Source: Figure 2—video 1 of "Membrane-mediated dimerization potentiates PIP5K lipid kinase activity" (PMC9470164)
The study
The authors put purified human PIP5KB, an enzyme that makes the lipid PI(4,5)P2 from PI(4)P, on artificial lipid bilayers supported on glass. They use single-molecule microscopy to study how the kinase binds the membrane, whether it acts alone or in pairs, and how this relates to its activity. There are no cells in this movie.

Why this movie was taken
It is the low-protein condition of a series in which labelled kinase is filmed with different amounts of unlabelled kinase. Here only 1 pM PIP5KB carrying the far-red dye Alexa647 is named, with no unlabelled kinase. Bright spots in the single grey panel are Alexa647 fluorescence at the membrane, seen by TIRF, which lights only a thin layer at the glass. The caption gives the membrane as 96% DOPC, 4% PI(4,5)P2; the matching figure legend says 98% and 2%, so this is unsure. The printed clock runs from 0.00 to 4.95 s, about 50 ms per distinct frame. Scale bar 2 µm.

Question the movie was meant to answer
How long do single kinase molecules stay on the membrane, and how do they move there?

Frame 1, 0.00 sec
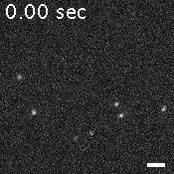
PIP5KB is a soluble kinase that works at membranes: in cells it docks on the inner face of the plasma membrane and phosphorylates PI(4)P to PI(4,5)P2. Its positively charged membrane-facing surface, known from other work, also holds on to the product, which can feed back to bring in more kinase. Here the bilayer is mostly neutral DOPC with a few percent PI(4,5)P2 and no listed PI(4)P, so the movie tests binding to product rather than catalysis. Each kinase should land from solution, drift with the lipids it grips, and let go when those contacts break. At 1 pM, with no unlabelled kinase, bound molecules should rarely meet, giving a baseline for judging whether pairing at higher density changes dwell time or mobility.

At this moment the membrane is almost empty of kinase. About seven Alexa647-PIP5KB particles sit on roughly 19 by 19 µm of bilayer, and the closest clear pair is still over 1 µm apart, much too far to be a dimer. They are probably single kinases, though brightness alone does not prove it. Two fainter ones may have moved quickly or been bound for only part of the exposure. The large bare areas reflect scarce kinase, not necessarily missing lipid. Dwell and motion need later frames.

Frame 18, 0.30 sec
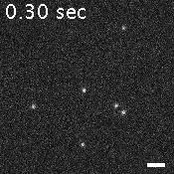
Single PIP5KB molecules are exchanging between solution and membrane while diffusing along it. One kinase lands near the centre by 0.05 s and is still bound at 0.30 s; another appears at the top only now. The upper-left kinase vanishes by 0.20 s and one of the two faint ones by 0.05 s, through release or dye bleaching. The rightmost one instead drifts out of view, so its loss is not unbinding. Four of the original seven persist, so some molecules stay bound for at least 0.3 s. The other faint spot soon brightened, suggesting it had just landed.

Bound kinases move by varied, irregular steps. The upper member of the close pair ends only about 0.2 µm from where it began, as expected for slow diffusion, probably tethered through PI(4,5)P2. The lower kinase shifts about 1.2 µm in 0.1 s, and at 0.25 s its light is split between two spots 0.9 µm apart that together match one kinase. It probably hopped within that exposure, by moving fast for a moment or by letting go and rebinding nearby. The pair stays about 1 to 1.5 µm apart, showing no dimerisation.

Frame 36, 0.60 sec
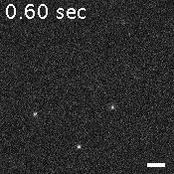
PIP5KB is leaving the membrane view faster than new kinase lands: six bound molecules fall to three, with no clear arrival. The central kinase and the lower member of the close pair dim at 0.35 s and are gone by 0.40 s, while the top one is lost by 0.60 s apart from a doubtful faint trace. A dim last frame fits a molecule lost partway through an exposure, by unbinding or bleaching. The central and top kinases landed during the movie, so both visits lasted about 0.3 s. The three survivors date from the start, putting their stays at 0.6 s or more. This spread is expected if release is random, though so few molecules cannot give a rate.

The left kinase appears as two dim lobes at 0.35 s, then one spot at the new position, so it probably hopped about 0.6 µm within that exposure. The pair's lower member faded without its neighbour brightening, which argues against merger into a dimer.

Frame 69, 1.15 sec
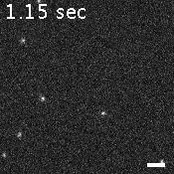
Landing now outpaces loss: the membrane goes from three clear kinases to about seven, including partial ones at the view's edges. At this density such swings are expected from chance, so they need not mean positive feedback. A top kinase, dim at 0.65 s and bright from 0.70 to 0.80 s, lies about 1.2 µm from the trace at 0.60 s, so it could be a new landing or the same molecule after a hop. Kinases arrive at upper left by 0.75 s, right of centre by 0.80 s, near the lower-right corner by 0.85 s and at lower left by 1.00 s. The one right of centre leaves after 1.10 s, a visit of about 0.3 s, while the centre-right kinase, present from the start, has now stayed at least 1.15 s. The lowest original is gone by 0.95 s.

Two positions change abruptly. The upper-left kinase barely moves until 1.00 s; at 1.05 s its place is empty and a dim one sits 1.4 µm away, reaching full brightness by 1.15 s. The left kinase is missing at 1.05 s, and one is bound about 1.4 µm away at 1.10 s. Such steps are far too large for the slow diffusion of their neighbours, so each could be a hop or a loss with a separate landing, and neither supports a long stay.

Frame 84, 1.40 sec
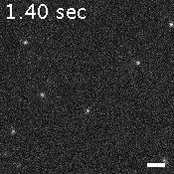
PIP5KB landings and losses are now close to balanced, so bound numbers stay roughly steady while individual molecules turn over. An upper-right kinase is faint at 1.35 s and brighter in the same place at 1.40 s, as expected if it landed partway through an exposure; the one at the right edge could have drifted in. Near the lower-left edge, a kinase appears by 1.20 s, and it and its neighbour are both only faint traces at 1.40 s. The newer visit therefore lasted about 0.2 s, ended by release or bleaching. The upper-left kinase remains, now securely bound for about 0.35 s, so short and longer stays coexist.

Three left-hand molecules shift only about 0.3–0.8 µm net. The centre-right kinase dims at 1.20 s, and at 1.25 s one sits about 1.6 µm away, then barely moves. That could be one large step, but loss plus a nearby landing fits at least as well, so its long dwell is secure only to about 1.2 s. No molecules visibly pair.

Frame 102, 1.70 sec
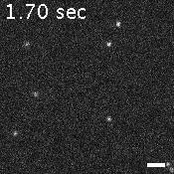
PIP5KB is turning over mainly through brief visits, while a few longer-bound kinases remain on the left. The upper-right kinase first seen at 1.35 s is gone by 1.50 s. Another there is faint at 1.55 s, clear at 1.60 s and only a displaced trace at 1.65 s, so it stayed about 0.1 s. The right-edge kinase could have drifted out. One new kinase near the top is bound from 1.60 s; its neighbour, a trace at 1.65 s, is bright at 1.70 s, as expected for a landing.

The upper-left kinase has now stayed about 0.65 s. The three left-hand molecules shift only 0.2–0.8 µm net, consistent with continued lipid tethering.

The central kinase dims at 1.65 s, then one appears 2.4 µm away. That is too far for typical bilayer diffusion in 50 ms, so loss plus a separate landing is likelier. Two kinases near the lower-right corner lie about 0.65 µm apart: neighbours, not a dimer. The inner one has been in view there since 0.85 s, another stay of about 0.85 s.

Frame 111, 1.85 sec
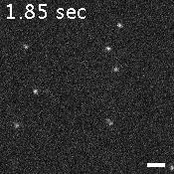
PIP5KB is mostly holding on to the membrane in this interval: seven of eight bound kinases appear to persist for 0.15 s, while one landing balances one loss. The newcomer, absent at 1.75 s and bright at 1.80 s, appears about 2 µm from any neighbour, so it came from solution rather than splitting from a bound molecule. The upper-left kinase has now stayed about 0.8 s.

Most kinases shift only 0.2–0.5 µm net, close to 0.2 µm²/s and slower than lipids usually move in a fluid supported bilayer, probably because each drags several PI(4,5)P2 molecules. The lower-left one instead smears and jumps about 0.7 µm in one 50 ms step. Slow diffusion at one steady rate would almost never give such a step, so some kinases probably move faster for moments. The lower-middle kinase looks spread into two dim lobes at 1.85 s, probably one molecule moving during the exposure rather than a pair.

Near the lower-right corner, the inner neighbour disappears at 1.80 s by release, bleaching or slipping behind the scale bar, after about 0.9 s. The remaining kinase is dim then, giving no support for merger into a dimer.

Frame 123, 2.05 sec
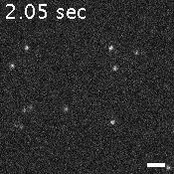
PIP5KB landings outnumber losses here, four to two, raising the bound count from eight to ten without any sign of clustering. Arrivals at the left side and lower left are bound by 2.00 s, then two more by 2.05 s. Each is 2 µm or more from any recently lost molecule, so recruitment from solution is likelier than rapid movement. The left kinase is bright at 1.90 s but gone at 1.95 s, an abrupt release or bleach; the top one dims before vanishing. The upper-left kinase has now stayed about 1.0 s.

Two lower-left molecules each become a pair of dim lobes at 2.05 s, about 0.7 µm apart, whose combined signal is about that of one kinase or less. Movement during the exposure is therefore likelier than a second landing, although partial loss is possible for the fainter one.

Four clear survivors shift only 0.1–0.3 µm net in 0.2 s, nearer 0.1 than 1 µm²/s. Contacts with several PI(4,5)P2 lipids might add drag, but slow molecules are also easiest to follow.

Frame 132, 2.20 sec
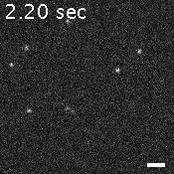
PIP5KB now leaves the view faster than it lands: ten bound kinases fall to seven through four losses and one arrival. All four losses fall between 2.10 and 2.15 s. Surviving kinases stay bright, so chance grouping of independent releases or bleaching is likelier than a membrane-wide change. The lower-right kinase and the left member of the upper-right group dim before disappearing; the corner one may have drifted out. A top arrival persists from 2.15 to 2.20 s. The upper-left kinase has now stayed about 1.15 s.

Both lower-left twin signals become single spots by 2.10 s, strengthening the case for motion during an exposure over pairing. Four clear survivors shift at most about 0.35 µm net in 0.15 s, again favouring slow diffusion. Yet the lower-middle kinase forms two dim lobes about 0.7 µm apart at 2.20 s, probably one quick hop. Mobility may therefore vary, perhaps with the number of PI(4,5)P2 contacts, though an overlapping landing remains possible.

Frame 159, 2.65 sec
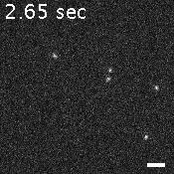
PIP5KB has nearly replaced its bound population in 0.45 s: six of seven kinases are lost and four land, leaving five. Three bright kinases, at left, lower left and upper right, all vanish between 2.40 and 2.45 s. The centre-right kinase stays, so coincident single releases or bleaching are likelier than the membrane losing its grip. The long-bound upper-left kinase dims at 2.25 s and is gone by 2.30 s, closing a visit of about 1.2 s. The upper middle-left arrival is faint at 2.50 s and bright by 2.55 s, as expected for landing partway through an exposure.

A newcomer lands near the centre-right kinase by 2.45 s; they are about 1.7 µm apart at 2.50 s and about 1.0 µm at 2.65 s. They remain two distinct molecules, and random diffusion explains the approach without attraction or dimerisation.

The lower-middle kinase's two lobes become one brighter spot at 2.25 s, supporting a hop rather than a second landing. It is gone by 2.30 s. In that same step the lower-left kinase shifts 1.0 µm at full brightness, probably another hop.

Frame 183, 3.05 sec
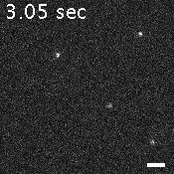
PIP5KB keeps the membrane sparsely occupied through turnover: three of five clear kinases are lost and two lasting replacements land, leaving four. The approaching centre-right pair ends without merging. One member dims at 2.70 s while its neighbour stays bright, and both are gone by 2.75 s, so separate releases or bleaching fit better than formation of a dimer.

An upper-right kinase, only a trace at 2.75 s, is bright in the same place by 2.80 s, as expected for landing partway through an exposure; the lower-central one appears by 2.85 s. The right-hand kinase is still bound at 2.80 s but gone at 2.85 s. A faint spot 2.3 µm away at 2.85 s could be that molecule after an unusually large move, but a separate visit is likelier.

The upper-left survivor, bound at least 0.55 s, shifts only 0.3 µm net in 0.4 s, while the lower-right one shifts 0.9 µm. Random diffusion could produce that difference without distinct binding states. The lower-central kinase becomes broader by 3.05 s yet keeps its total signal and place, so it is probably blurred by motion within the exposure.

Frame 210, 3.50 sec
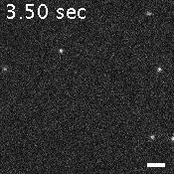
PIP5KB turnover pauses here: between 3.20 and 3.40 s the same five bound kinases appear throughout. The bound count then ends at six, up from four, although the lower-central kinase was lost by 3.10 s. With so few molecules and random release, a quiet 0.2 s is expected by chance and need not mean tighter binding. The right-hand kinase, a trace at 3.15 s and bright at 3.20 s, is far from any other, so it landed from solution. The left one brightens from a trace at 3.10 s, but could have drifted in. The upper-left kinase has now stayed about 1.0 s and the lower-right one about 1.05 s.

Both long stayers shift only about 0.6–0.7 µm net in 0.45 s, roughly 0.2 µm²/s, again favouring slow, lipid-tethered diffusion. Abrupt moves interrupt this: the lower-right kinase is dim at 3.15 s and bright 0.9 µm away at 3.20 s, and the right-hand one shifts 0.75 µm at 3.25 s, leaving a faint trace at its old place. The upper-right kinase is probably lost after about 0.65 s, with a separate landing 2.6 µm away by 3.50 s rather than one huge move. The right-edge newcomer could be the molecule glimpsed there at 3.10 s, returning.

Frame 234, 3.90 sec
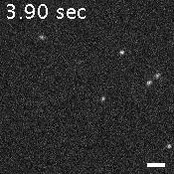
PIP5KB again replaces much of its bound population while the count starts and ends at six, dipping to three at 3.80 s before three landings by 3.90 s. The upper-left kinase is fully bright at 3.75 s and gone by 3.80 s, ending a visit of about 1.25 s, one of the longest so far; the top one is already dim at 3.75 s and is lost with it. The molecule at upper left by 3.90 s is 2.6 µm away, so it is probably a new landing. The lower-right kinase smears, dims and is lost after 3.60 s, a stay of about 1.15 s. The left one drifts to the edge, so its loss need not mean unbinding.

A kinase lands beside the right-hand molecule: two faint lobes about 1.2 µm apart at 3.55 s, together about one kinase's signal, become one bright spot by 3.60 s, probably fast movement or a hop within the exposure. The neighbours start about 1.0 µm apart, separate to 1.6 µm and end at 1.2 µm, so proximity does not hold them together. The right-hand kinase has now stayed about 0.7 s. The lower-right-edge molecule seen from 3.75 s could be the earlier edge kinase returning or a new landing.

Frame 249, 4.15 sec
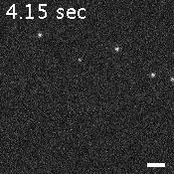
Individual PIP5KB molecules can come close on the membrane without visibly pairing, and this interval gives a clear example. The two right-hand kinases drift from about 1.25 to 0.85 µm apart by 4.00 s. One then dims while still separate and is gone by 4.05 s, while its neighbour stays in place without clearly brightening, so release or bleaching fits better than a merger. The survivor splits into two faint lobes at 4.10 s, one near its old position and one where a single bright spot sits at 4.15 s, which suggests a hop of about 0.6 µm.

The central kinase, which landed after 3.80 s, dims at 4.00 s and is lost by 4.05 s, a visit of only about 0.1–0.2 s. Another, a trace at 3.90 s, is bright by 3.95 s and weak again at 4.15 s, perhaps leaving. The lower-right-edge loss and right-edge arrival could be drift. The upper-left and upper-right kinases persist, shifting about 0.35 and 0.65 µm in 0.25 s, within the slow, variable diffusion seen before.

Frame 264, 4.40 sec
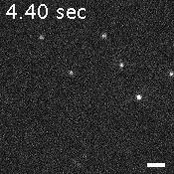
Landings and losses of PIP5KB nearly balance again, with four clear bound kinases and a trace becoming six. The central trace is gone by 4.20 s, while one appears 1.7 µm away, so loss plus a landing is likelier than one large step. The right-hand kinase holds within about 0.2 µm, fades at 4.35 s and is gone by 4.40 s. Its visit lasted at least 0.75 s, or about 1.15 s if it was the older of the earlier pair. Two arrivals at 4.40 s lie over 2.5 µm from any prior molecule, so they probably came from solution. One is twice as bright as the usual kinase, as two dyes would be, but one frame cannot identify a dimer. A lower kinase appears at 4.35 s and at 4.40 s is a scatter of faint traces reaching over 1 µm away, together about one kinase's signal, so it is probably still bound and moving fast.

The upper-right kinase forms two lobes at 4.20 s, then one spot near the newer position, supporting a hop. It does so again at 4.35 s, with lobes about 1 µm apart, and by 4.40 s is one bright spot about 1.2 µm from its place at 4.30 s, whereas the upper-left one shifts 0.3 µm over the interval. Mobility thus remains varied among molecules with no visible partner.

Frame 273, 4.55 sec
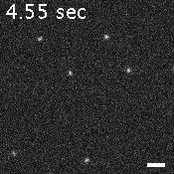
PIP5KB keeps turning over while its bound number holds at six: the brightest kinase and its upper neighbour are lost, and two landings plus a reappearing molecule make up for the losses. The upper neighbour is gone by 4.45 s. The double-brightness kinase falls to below one usual kinase's signal at 4.45 s and disappears by 4.50 s, so it stayed only about 0.1 s. Loss partway through an exposure explains that fading; two dyes bleaching in sequence could look the same, so it does not show a dimer. The lower-left kinase, first seen at 4.50 s, lies far from any other and probably landed from solution. The centre-right one at 4.55 s is about 1 µm from the lost neighbour, so return from a dark state remains possible. The right-edge kinase probably drifted out.

The lower kinase, smeared at 4.40 s, is a single spot by 4.45 s and then barely moves, which supports brief fast motion rather than release. Three survivors shift just 0.1–0.25 µm net; the upper-left has stayed about 0.65 s.

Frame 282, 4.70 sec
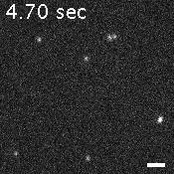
PIP5KB landings slightly outnumber losses: two kinases leave the membrane and three arrive, one of them unusually bright. The one left of centre dims at 4.65 s and the centre-right one stays near full brightness; both are gone by 4.70 s, consistent with separate release or bleaching. The centre-right visit therefore lasted only about 0.1–0.15 s. A kinase is bound near the upper centre by 4.70 s, about 2 µm from the nearer loss, so a new landing is likelier than one large step.

The right-hand kinase lands by 4.60 s, far from any other, and by 4.65 s is twice as bright as its neighbours. That sustained brightness could reflect a second dye or a pre-formed dimer, but without stepwise bleaching neither is shown.

The upper-right signal becomes two spots about 0.6 µm apart at 4.70 s, each as bright as a whole kinase. One molecule hopping would share its light between them, so a second kinase has probably landed beside the first, well short of dimer contact. Three others shift only 0.1–0.25 µm; the upper-left has stayed about 0.8 s.

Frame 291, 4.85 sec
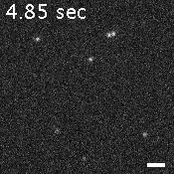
The two upper-right PIP5KB signals behave as separate kinases diffusing close together: both keep full single-kinase brightness from 4.70 to 4.85 s, turning relative to each other while about 0.4–0.6 µm apart. The gap is far larger than a protein dimer, and slow diffusion could keep neighbours this close for 0.15 s by chance.

The very bright right-hand kinase is lost between 4.80 and 4.85 s without an intermediate level, ending a visit of about 0.25 s. This gives no sign of two dyes bleaching in turn, though a dimer leaving whole would look the same. By 4.80 s another kinase lands about 1.7 µm away and stays nearly in place.

The lower-left kinase is gone by 4.80 s, while a faint new one appears 5 µm away. The lower one dims, perhaps leaving. The upper-left one looks softer at 4.80 s but keeps its total signal, so it was probably blurred by motion; it has now been bound about 0.95 s.

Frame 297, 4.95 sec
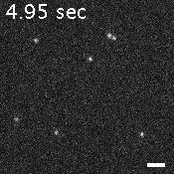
Most bound PIP5KB holds on through the final 0.1 s, with one loss and one appearance keeping the count at seven. The lower kinase, already dim, is gone by 4.90 s after about 0.5 s. One appears at lower left by 4.95 s, more than 3 µm from the kinase lost there by 4.80 s. That is too far for the same molecule to have drifted unseen, so it is probably a new landing. The faint lower-middle arrival brightens in place, supporting a real landing.

The upper-right pair turns further but stays about 0.5–0.6 µm apart. Two kinases diffusing independently at about 0.1 µm²/s could remain this close for 0.25 s without touching. The others shift at most about 0.3 µm net.

The upper-left visit reaches about 1.05 s and is cut off by the movie's end. Across the movie, visits seen from start to finish range from about 0.1 to 1.3 s. Kinase thus binds briefly and moves variably without demonstrated dimerisation, although dimers landing ready-made cannot be excluded.

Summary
PIP5KB is a soluble lipid kinase that must reach a membrane to meet its substrate, and it also binds its product, PI(4,5)P2. With no listed PI(4)P here, the movie shows binding, not catalysis. Kinases land from solution, diffuse along the bilayer, probably tethered through PI(4,5)P2, then disappear by release or dye bleaching. About seven are bound at 0.00 s and seven at 4.95 s, with swings from three (0.60 and 3.80 s) to ten (2.05 s). Nearly the whole population is replaced between 2.20 and 2.65 s, while five molecules persist between 3.20 and 3.40 s; losses fall together no more often than independent events would. The upper-left visits ending near 2.30 and 3.80 s each lasted about 1.2 s, while others lasted about 0.1 s. Neighbours came within about 1 µm at 2.65 s and 0.8 µm at 4.00 s, then vanished separately rather than merging. Landing thus balances loss, with no sign of growing recruitment. About 0.02 kinases per µm² are bound, far below the roughly 100 per µm² at which later work puts dimerisation (PMC11405805).

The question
Visits seen from start to finish last about 0.4 s on average (half end within 0.3 s), and the longest about 1.3 s. Allowing for visits cut off by the movie's end gives a mean near 0.5 s. Visits under 50 ms are largely missed and large hops can break a track, so this is probably low; a later study of the same kinase on 2% PI(4,5)P2 gives about 0.8 s for 95% of visits (PMC11405805). Most losses are probably release: with 50 nM unlabelled kinase, in the companion movie, the same dye stays on for seconds, unless its illumination was weaker. Movement is lateral and irregular, with no shared direction. Step sizes fit about 0.2–0.25 µm²/s overall, and better a mixture of mostly slow steps (about 0.15 µm²/s) and about 6% near 1 µm²/s. Most visible molecules act alone, but their subunit number is not shown.

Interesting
1. Some kinases move slowly, then abruptly hop 0.6–1.2 µm (0.25, 0.35, 2.20, 4.10, 4.20 and 4.35 s). In those frames two lobes appear whose light adds up to about one kinase, and a single slow diffusion rate cannot produce that. A chance landing nearby would be too rare to explain them all. Confidence that hops are real is moderate to high; the cause is a guess. The kinase may briefly hold fewer lipids, or let go and rebind, as proposed for PTEN on cell membranes (PMC4161299) and seen for C2 domains on supported bilayers (PMC4670... not needed here: PMC4671060). Faster imaging and graded PI(4,5)P2 would separate these.

2. Two visits were twice as bright as the usual kinase (4.40 s, and 4.65–4.80 s). They could be ready-made dimers or doubly labelled monomers. Confidence in a dimer is low, since the first faded through one partial frame and the second vanished in one step. Bleaching-step counts with a known labelling ratio, or two-colour kinase, would tell.

3. Two upper-right kinases, each at full single-kinase brightness, stayed 0.4–0.6 µm apart from 4.70 to 4.95 s. Slow diffusion by chance is likeliest; a shared PI(4,5)P2-rich patch is a guess. Longer movies could compare close-pair durations with simulated independent tracks, alongside a labelled PI(4,5)P2 sensor.

